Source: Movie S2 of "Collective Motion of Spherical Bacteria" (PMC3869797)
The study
The authors place a small drop of an overnight (18 h) culture of the motile bacterium Serratia marcescens on glass, film the cells at the drop's upper surface by phase contrast at 100 frames per second, and measure how they move at different cell densities. Cells in these cultures are spherical, about 1 µm across; most earlier work used rod-shaped bacteria.

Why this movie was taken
It is the computed flow for wild-type strain 274, with bacteria covering a fraction 0.67 of the area. It is not a raw image: no cells are visible. Velocities were calculated from consecutive frames by optical flow and averaged onto a grid. Each arrow gives local direction and speed; longer means faster. Colour also gives speed: green below 20 µm/s, pink 20 to 40 µm/s, red above 40 µm/s. Single panel, no printed clock or scale bar. Frame size is 100 µm (which side is not stated); the movie covers 2 s of real time. A black strip at the bottom of the last frame is not explained in the paper.

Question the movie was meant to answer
How are local speed and direction of movement arranged across the field, and how do they change with time?

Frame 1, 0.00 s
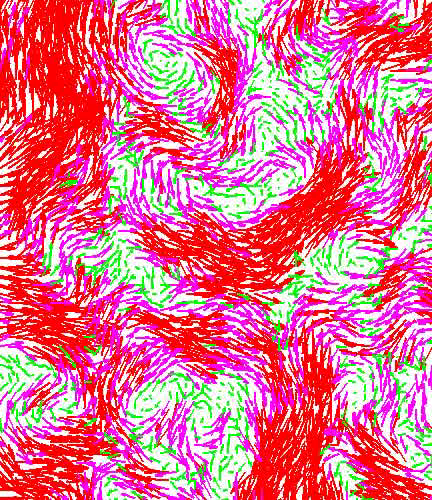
The system is a crowd of swimming Serratia marcescens packed at the upper surface of a small drop, covering about two-thirds of the area. Each cell is a sphere about 1 µm across; in this species, rotary motors powered by ions crossing the membrane turn helical flagella that push the body through the liquid. At this scale viscosity overwhelms inertia, so flow persists only while cells keep pushing. Rod-shaped bacteria can align by bumping side to side, but spheres have no long axis, so any shared direction here probably comes from flows stirred by neighbours, flagellar contacts and crowding. The experiment tests how such cells organise their motion in space and time.

The population is already moving collectively. Neighbouring arrows run nearly parallel in streams faster than 40 µm/s, roughly 10 to 20 µm wide, so many cells share a heading. Between them, cells circulate around slow cores below 20 µm/s, with speed rising outward, as expected of vortices. In the enlarged region, one stream arches over a slow area holding smaller, less orderly swirls. The slow cores need not contain weak swimmers, because averaging cancels opposing motions. A single frame cannot show how long these structures last.

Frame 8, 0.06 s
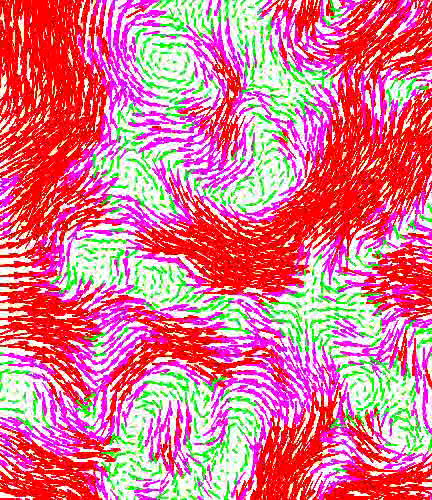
The crowd keeps its largest structures but redistributes speed between them. The big vortex and the curved stream below it persist, so this coordination outlasts 0.06 s. That stream widens and links with fast cells beside it, while the poorly ordered cells between it and the vortex settle into a clearer swirl.

The steepest change is in the enlarged region, where the upper end of a fast stream drops from above 40 µm/s to mostly below it over some 10 to 20 µm. In 0.06 s a cell moving at 40 µm/s covers only about 2.4 µm, so the fast cells did not simply travel away. Cells largely in place changed velocity together, probably through the fluid they share and contact with neighbours. With inertia negligible, they slow as soon as the net push on them falls. Above this stream, arrows bend into a cross-shaped slow zone, as expected where streams meet and divert sideways; opposing pushes may cancel there.

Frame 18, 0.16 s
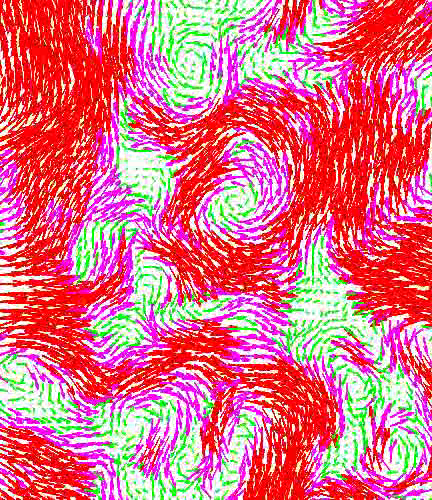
The crowd gathers disordered motion into a stronger vortex. The swirl between the upper vortex and the curved stream tightens, and by about 0.13 s cells faster than 40 µm/s nearly encircle its slow core, then hold that pattern to 0.16 s. The upper vortex persists but shrinks. Because the two share the stream between them, they should turn in opposite senses, like meshed gears, which lets neighbouring cells move together with less shear.

In the enlarged region, the stream that had slowed recovers: by 0.09 s the cells between it and the arching stream speed up, joining both into one fast bend. That gap was roughly 10 µm, yet a cell at 40 µm/s covers only about 1.2 µm in 0.03 s, so velocity again changed in place, probably as swimmers' pushes came into line through shared fluid and contacts. The cross-shaped slow zone lasts throughout, supporting a meeting point of streams.

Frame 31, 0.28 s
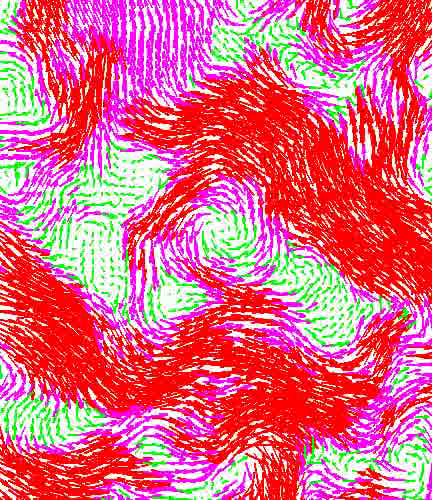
The crowd trades small swirls for longer streams. The upper vortex, present since the start, weakens and by 0.26 to 0.28 s gives way to nearly parallel motion at 20 to 40 µm/s, so its cells keep moving but lose their circular pattern. The central vortex survives, although its fast ring thins and breaks. Its core shifts roughly 7 µm, while core cells below 20 µm/s could cover at most 2.4 µm, so the vortex is a pattern passing among swimmers rather than a fixed group of cells.

In the enlarged region, the small swirl beside the arching stream is squeezed and disappears. Between 0.24 and 0.28 s the arch opens into a broad band that bends along the former swirl's far side, and the cross-shaped slow zone finally loses its form. Probably the stream's combined push turns the weaker neighbouring swimmers through shared fluid and contacts. Above, another diagonal stream consolidates, while the broad upper flank stream slows and narrows, so speed is not rising everywhere.

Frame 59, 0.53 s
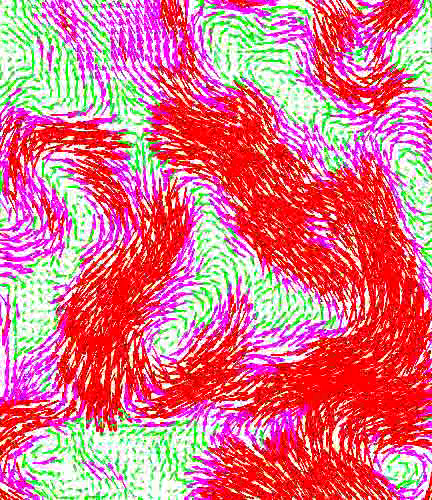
The crowd reroutes its main streams and replaces its central vortex instead of carrying it along. By 0.32 s a small second swirl appears roughly 20 µm from the old core, where the fast arm beside that vortex meets the lower stream. It strengthens by 0.40 s as the old core dissolves into a slow, triangular region, so vortices here can fade and form anew as well as shift.

The left flank stream collapses between 0.32 and 0.45 s, while the arm broadens from a thin band to about 15 µm. The diagonal stream bends along the right side into the lower stream, and by about 0.40 s these streams form a nearly closed loop. Probably, losing the flank's push lets the arm's swimmers dominate the shared fluid.

In the enlarged region, slow cells organise into a swirl by 0.36 s; by 0.53 s a fast band curves around it into the arm. A cross-shaped slow zone beside this band suggests streams again meet or part there.

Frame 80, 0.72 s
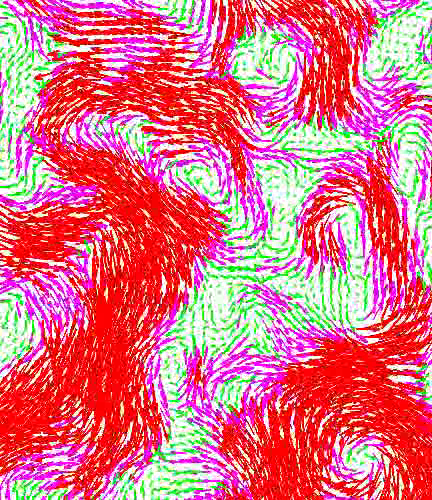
The crowd breaks the nearly closed loop and rebuilds its fast motion around the edges. In the enlarged region, the diagonal stream narrows from roughly 18 µm and detaches from the right-hand stream by 0.62 to 0.66 s, leaving a thin, slowing tongue. Cells beyond the break curl into a tight hairpin by 0.70 s, while a new swirl forms between the tongue and the left arm. The weakened centre probably reflects swimmers no longer pushing in a common direction, rather than swimmers stopping.

The lower stream also disconnects from the central vortex, which by 0.72 s has lost most of its fast rim on that side. Its slow core nevertheless keeps turning beside the left arm, so about 0.4 s after it formed the circulation tolerates losing much of its fast drive. Meanwhile the left arm joins the fast band above it, forming one long stream. The lower-right vortex gains a broad fast ring as its core shifts about 10 µm; core cells below 20 µm/s could cover under 4 µm, so this pattern too passes among swimmers.

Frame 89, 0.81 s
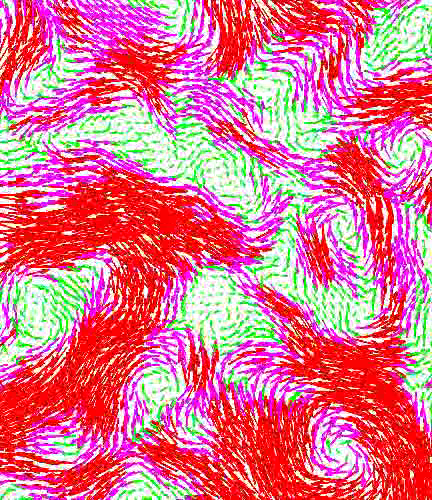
The crowd dismantles its long upper stream and replaces it with a narrower route. In the enlarged region, cells in the diagonal stream fall from above 40 to mostly 20 to 40 µm/s or less by 0.75 to 0.77 s. The swirl below it widens and weakens, probably because it has lost the drive along one side. By 0.81 s a new strand, only about 5 µm wide at its fastest, reaches the right-hand stream. Even at 40 µm/s a cell covers just 3.6 µm in 0.09 s, so cells along the strand probably sped up in place; their heading changed less than their speed.

The left arm separates from the band above and is rebuilt with the stream entering beside it, forming a broad bend. Its lower part narrows as slow-cored swirls become clear on both flanks: one near the field's edge and, opposite, the central vortex, now about 0.5 s old. The companion vorticity movie gives them opposite senses, as expected of a pair beside one stream, probably turned by its push through the shared fluid. The lower-right vortex survives, its core shifting about 5 µm, so structures here have very different lifetimes under the same crowding.

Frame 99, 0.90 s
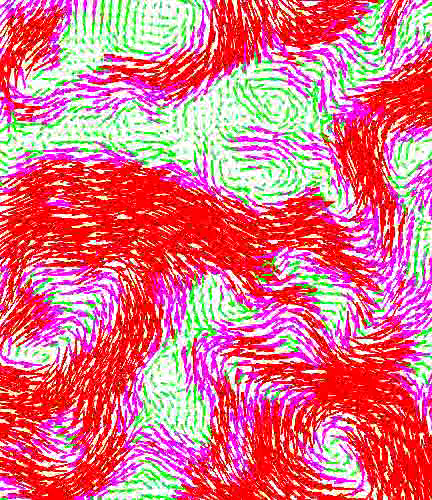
The crowd abandons the narrow strand built by 0.81 s and sends its main stream across the field by a lower route. In the enlarged region, the broad stream joins the separate fast band beside the right-hand vortex by about 0.83 s, closing a gap of roughly 10 µm. A cell at 40 µm/s covers under 1 µm in that time, so intervening cells sped up in place, and here they also turned toward the stream, probably as shared fluid and contacts brought their pushes into line. The stream then widens and squeezes that vortex until its circular pattern is gone by 0.90 s.

The strand slows below 40 µm/s by 0.85 s and turns to run between two slow, elongated swirls, which should counter-rotate. Near the top, a fast curve forms around a widening slow core. The central vortex, right of the left arm, finally loses its closed circulation by about 0.88 s, after more than 0.5 s. The lower-right vortex barely moves, perhaps because fast cells still drive most of its rim.

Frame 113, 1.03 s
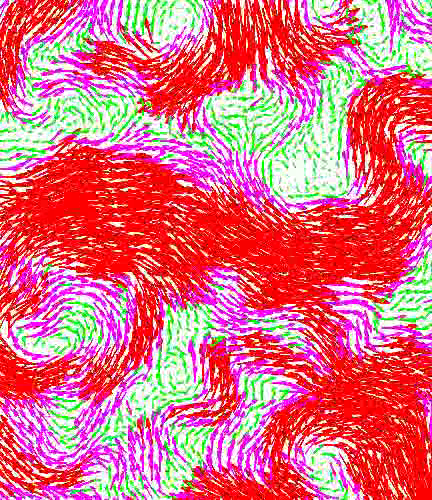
The crowd gives its main stream a longer path and draws fast motion away from a side branch. In the enlarged region, the stream roughly doubles in width, from about 10 to 20 µm, and joins the right-hand stream by 0.98 s, forming one S-shaped route. The last gap closes within about 0.02 s, when a cell at 40 µm/s covers under 1 µm, so swimmers there again changed velocity in place.

The weak strand above falls mostly below 20 µm/s by 0.96 s. The swirl beneath it then loses its closed circulation by 1.03 s, as cells on its left flank join the main stream. Lying beside a fast stream is therefore not enough to sustain a vortex; its cells probably also need a return flow opposite.

Meanwhile, the left arm's lower part thins from about 12 to 5 µm, perhaps because neighbouring swimmers now align with the main route. The left vortex persists with a wider slow interior, and the lower-right vortex still survives.

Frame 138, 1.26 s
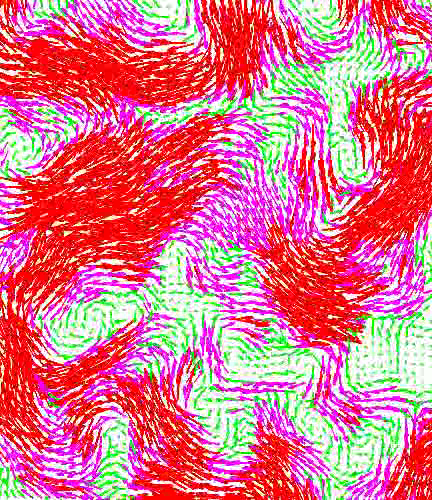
The crowd breaks its S-shaped main stream in two and loses its long-lived lower-right vortex. Cells in the stream's middle slow to 20 to 40 µm/s from about 1.14 s, and the gap between the fast halves widens to over 10 µm by 1.26 s. Arrows still curve smoothly across it, so swimmers there weaken in net speed without losing common direction.

The lower-right vortex loses its closed circulation between 1.06 and 1.14 s, as its fast rim thins and the fast link to the main stream fades. This fits the earlier idea that rim cells sustain it, though the order is too close to show cause.

In the enlarged region, the hooked strand fades by 1.18 s and a broad slow zone spreads beside it, probably where pushes oppose; below, another stream strengthens. Elsewhere, an upper-left band broadens, and a new strand curves into the right-hand stream around an elongated slow core. The left vortex persists but becomes elongated, so fast motion is being redistributed.

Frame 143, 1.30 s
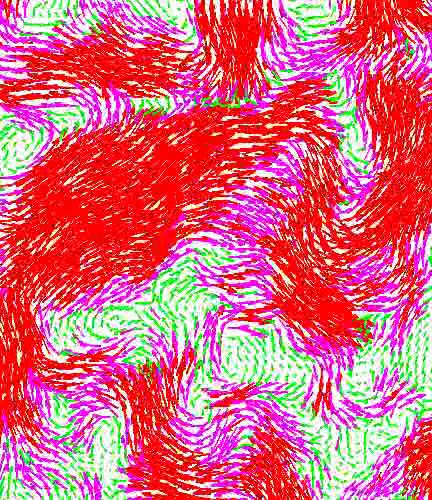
The crowd reconnects its broken main stream, mostly by a detour around the gap. In the enlarged region, the left half widens and sends a fast band along its upper edge, which bends into the curved strand by about 1.28 s and restores a route to the right-hand stream. That link spans roughly 15 µm, yet a cell at 40 µm/s covers only 1.6 µm in 0.04 s, so swimmers along it sped up and turned in place. Cells inside the bend stay at 20 to 40 µm/s, and their pocket shrinks as both flanks speed up. They had kept a shared heading, which probably made realignment easy.

A thin slow seam persists where the stream from the top fans out against this new band, probably because their pushes conflict. Meanwhile, the upper-left band narrows and slows. The left vortex flattens as its fast lower rim thins, while slow cells below the main stream round up into a clearer swirl, so order also changes where net speed is low.

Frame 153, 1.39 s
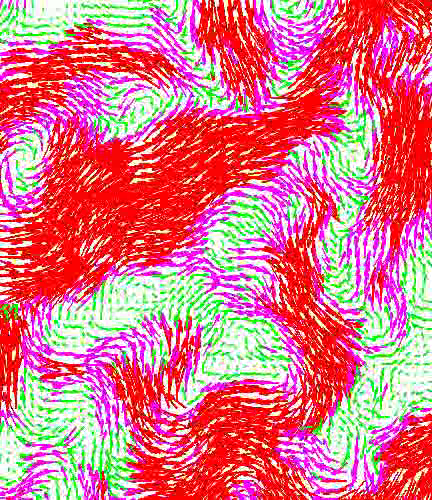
The crowd abandons the detour opened by 1.28 s and redirects its streams at both ends. Around 1.33 to 1.35 s the bend between the main stream and the curved strand slows below 40 µm/s, and the strand also separates from the right-hand stream. The main stream's upper end instead joins the fast cells at the upper right, so losing one partner did not weaken the stream itself.

In the enlarged region, the strand extends roughly 15 µm along the slow swirl's flank and hooks beneath it. The lower stream broadens at the same time, and the two nearly join by 1.37 to 1.39 s. A cell at 40 µm/s covers only 3.6 µm in 0.09 s, so cells there probably sped up in place. The swirl beside the strand stays clearly circular until about 1.35 s, then loosens by 1.39 s, its interior still below 20 µm/s. Fast neighbours therefore do not at once strengthen a slow swirl, and may distort it while they rearrange.

At the left edge, the vortex above the main stream gains a faster rim, while the flattened one below loses its closed circulation.

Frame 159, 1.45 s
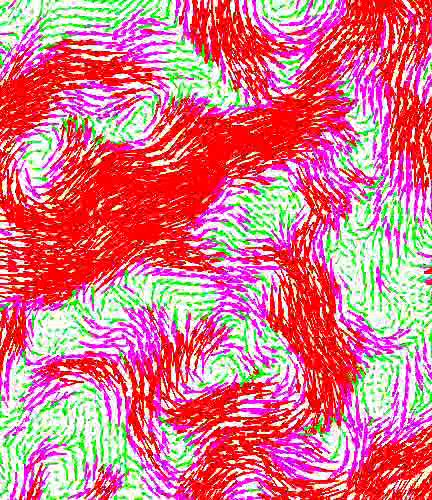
The crowd rewinds a loosened slow swirl into a vortex while opening a side branch from its main stream. From about 1.42 s, cells inside the right-hand strand's hook reorganise around a compact core, and by 1.45 s fast arcs line its left, lower and right sides. The new core lies several micrometres from the earlier swirl's and, in the companion vorticity movie, turns in the same sense, so some weak circulation probably survived while the pattern loosened. Fast flow on several sides may now strengthen it through shared fluid, but the earlier swirl turned with a slower rim, so a fast rim is not required for circulation to appear. Below, the broad lower stream breaks into narrower bands.

In the enlarged region, the strand's upper part thins to about 1.43 s, then widens by 1.45 s toward the main stream, still separated by cells at 20 to 40 µm/s. A narrow, uneven fast branch also forms beneath the neighbouring slow swirl, linking main stream and strand. Meanwhile, the right-hand stream slows and retreats from its lower end, leaving weak, disordered net motion.

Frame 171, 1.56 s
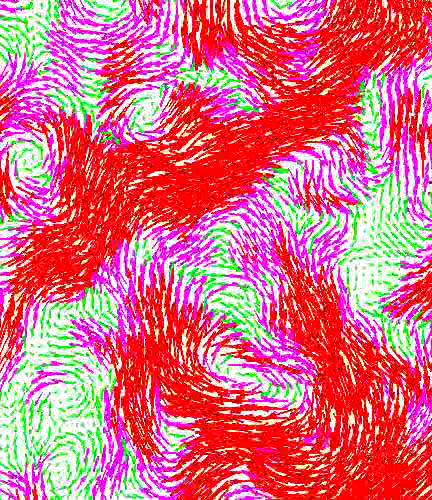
The crowd cuts the vortex's strand off from the main stream and gives it a new partner below. The side branch reported at 1.45 s fades by 1.54 s, and the strand's upper neck slows below 40 µm/s from about 1.49 s. In the enlarged region, its lower end fans from roughly 10 to over 20 µm wide. The slow pocket separating it from the bottom-right stream fills by 1.52 to 1.54 s, so the two merge. A cell at 40 µm/s covers only 4.4 µm in 0.11 s, so pocket cells probably sped up and turned in place.

The vortex gains a nearly complete fast rim by about 1.50 s, then its slow core stretches toward the strand. This fits drive from the rim, with the strengthening strand probably deforming the circulation.

Elsewhere, the upper-left band breaks up and the main stream's left end narrows, yet the adjacent vortex stays round, so it tolerates losing fast flow along part of its rim.

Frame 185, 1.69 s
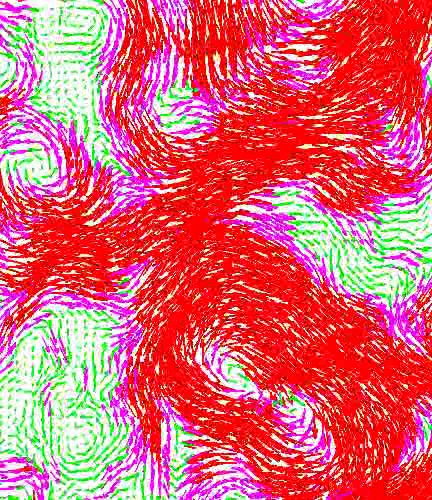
The crowd closes the central vortex's rim and then couples that vortex to the main stream, building the broadest connected fast region so far. By 1.61 s fast cells on its left flank arch over to the strand, and the slow swirl caught beneath the arch is absorbed. The roughly 10 µm gap to the main stream fills by about 1.64 s, when a cell at 40 µm/s covers only some 3 µm from 1.56 s, so intervening swimmers probably sped up in place, largely along headings they already had. By 1.69 s the rim is over 20 µm wide on its upper right, yet the core stays slow, as expected of rotation.

In the enlarged region, the stream's upper end broadens and links with the small fast patch beneath it, leaving a slow pocket between two fast branches, where opposing pushes may cancel.

Meanwhile, a new band from the top joins the main stream, and the swirl beside it loses its closed circulation. The left vortex survives despite a thinner fast flank, so coordination is growing unevenly.

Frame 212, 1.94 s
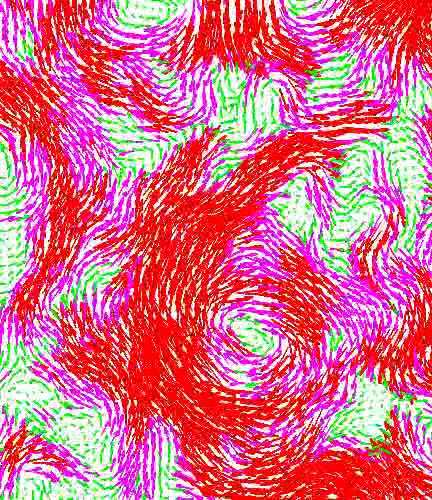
The crowd breaks up its broadest connected fast region, but keeps the vortex at its centre. By 1.77 s the slow pocket beside the core is gone and the vortex becomes rounder. Its core shifts about 9 µm by 1.94 s, while core cells below 20 µm/s could cover at most 5 µm, so the pattern again passes among swimmers. Its rim thins on the right from 1.89 s, yet circulation stays closed, so existing rotation tolerates uneven drive.

In the enlarged region, the band joining the main stream from the top fades by 1.77 s. A neighbouring stream briefly reaches down at 1.82 s, then retreats as a slow zone spreads, probably where pushes oppose. The main stream weakens until 1.89 s, then widens again and forks.

The left arm detaches by 1.89 s, fed instead by a band along the left vortex, which drifts to the field's edge. Above, cells circulate faster around the upper-left slow core, and a new curved stream forms below it.

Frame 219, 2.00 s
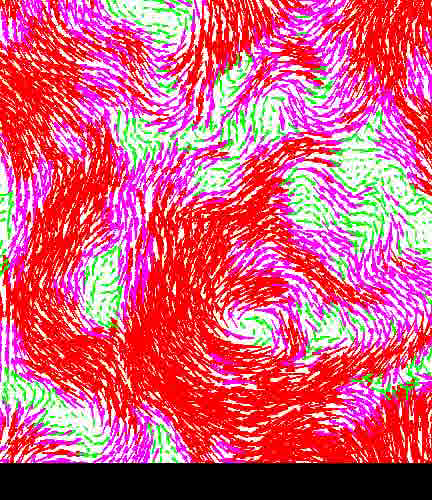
The crowd widens its fast network again and reroutes the central vortex's rim. Around 1.95 to 1.96 s the lower rim joins the right-hand stream. In the enlarged region, the slow zone below this link, roughly 13 µm across, shrinks to a remnant by 2.00 s as fast cells close in. At 40 µm/s a cell covers only 2.4 µm in 0.06 s, so swimmers there probably realigned in place.

The vortex's right flank thins from 1.96 s, and a slow pocket opens between core and outer flow. A thin fast strand still separates them at 2.00 s, so rotation persists, but much of the rim's motion now bends outside the pocket, probably because the right-hand stream offers a competing heading.

The left arm, detached by 1.89 s, rejoins the main stream at its lower end by 1.98 s, enclosing an elongated slow pocket. The main stream's upper end recedes by 2.00 s. Over 2 s collective order never disappears, but the vortices and streams carrying it keep changing.

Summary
Spherical *Serratia* cells swim by rotating flagella, and because viscosity damps flow at once, any stream lasts only while cells keep pushing. Crowded at the drop's surface, they probably share headings through fluid and contacts, since spheres have no long axis to align. At 0.00 s the population already moves in streams and vortices. By 0.53 s the streams form a nearly closed loop, which breaks by 0.72 s, yet the central vortex keeps turning to about 0.86 s. Around 0.98 to 1.03 s an S-shaped stream crosses the field, then splits by 1.26 s. A lower-right vortex lasts over 0.5 s and loses its closed circulation by about 1.14 s. From about 1.42 s a loosened slow swirl rewinds into a vortex of the same sense, whose fast rim joins the main stream by 1.69 s. That vortex still turns at 2.00 s, with a disrupted right flank. Cells repeatedly speed up or slow down in place, mostly along headings they already had, so collective motion persists while its pattern keeps reorganising.

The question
The crowd arranges speed and direction together: cells above 40 µm/s form streams roughly 5 to over 20 µm wide and fill nearly half the field, while slower cells occupy vortex cores and the places where streams meet or part (0.00, 0.53, 1.03 s). Direction usually varies smoothly between neighbours. Local speed can cross 20 or 40 µm/s within 0.02 to 0.1 s. Across the field, speed and flow axis lose about half their correlation in 0.1 to 0.15 s and nearly all by 0.4 s, whereas some vortices last over 0.5 s (0.29 to 0.86 and 1.45 to 2.00 s). The movie answers the question clearly for this flow, but only partly overall: distinct fields are about 0.015 s apart, arrow sense is hard to read without the companion vorticity movie, averaging hides individual cells, distances assume which side is 100 µm, and two seconds at one density give neither typical lifetimes nor density dependence.

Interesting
1. Speed changes outrun swimmers: gaps near 10 µm close within about 0.02 s (0.83 s). About 99% of newly fast places had already moved at 20 to 40 µm/s some 0.03 s earlier, and 92% had an axis within 30 degrees, so most closings are speeding up; clear turning is rarer (0.83, 1.28 s). Shared fluid may carry the change, but I am only moderately sure: the fast class has no upper speed limit, and gradual change can look sudden at a threshold. Track single cells with fluid tracers, and vary viscosity.

2. Vortices shift farther than their slow core cells could travel (0.28, 0.72, 1.94 s), suggesting patterns handed between swimmers. I am fairly sure of the shifts, less of the mechanism. Label a sparse subset of cells and follow whether they stay in the core.

3. Fast rims often accompany strong vortices (1.45 to 1.69 s), and one lost circulation as its rim thinned (1.06 to 1.14 s). Yet the central vortex outlived most of its fast rim by over 0.1 s (0.72 to 0.86 s), and a swirl turned at 1.28 to 1.35 s with a slower rim. Rim swimmers may drive the core, but the rim may instead reflect rotation, so I am unsure. Correlate rim speed and later vorticity across many vortices, or slow part of a rim using cells with light-controlled motors.

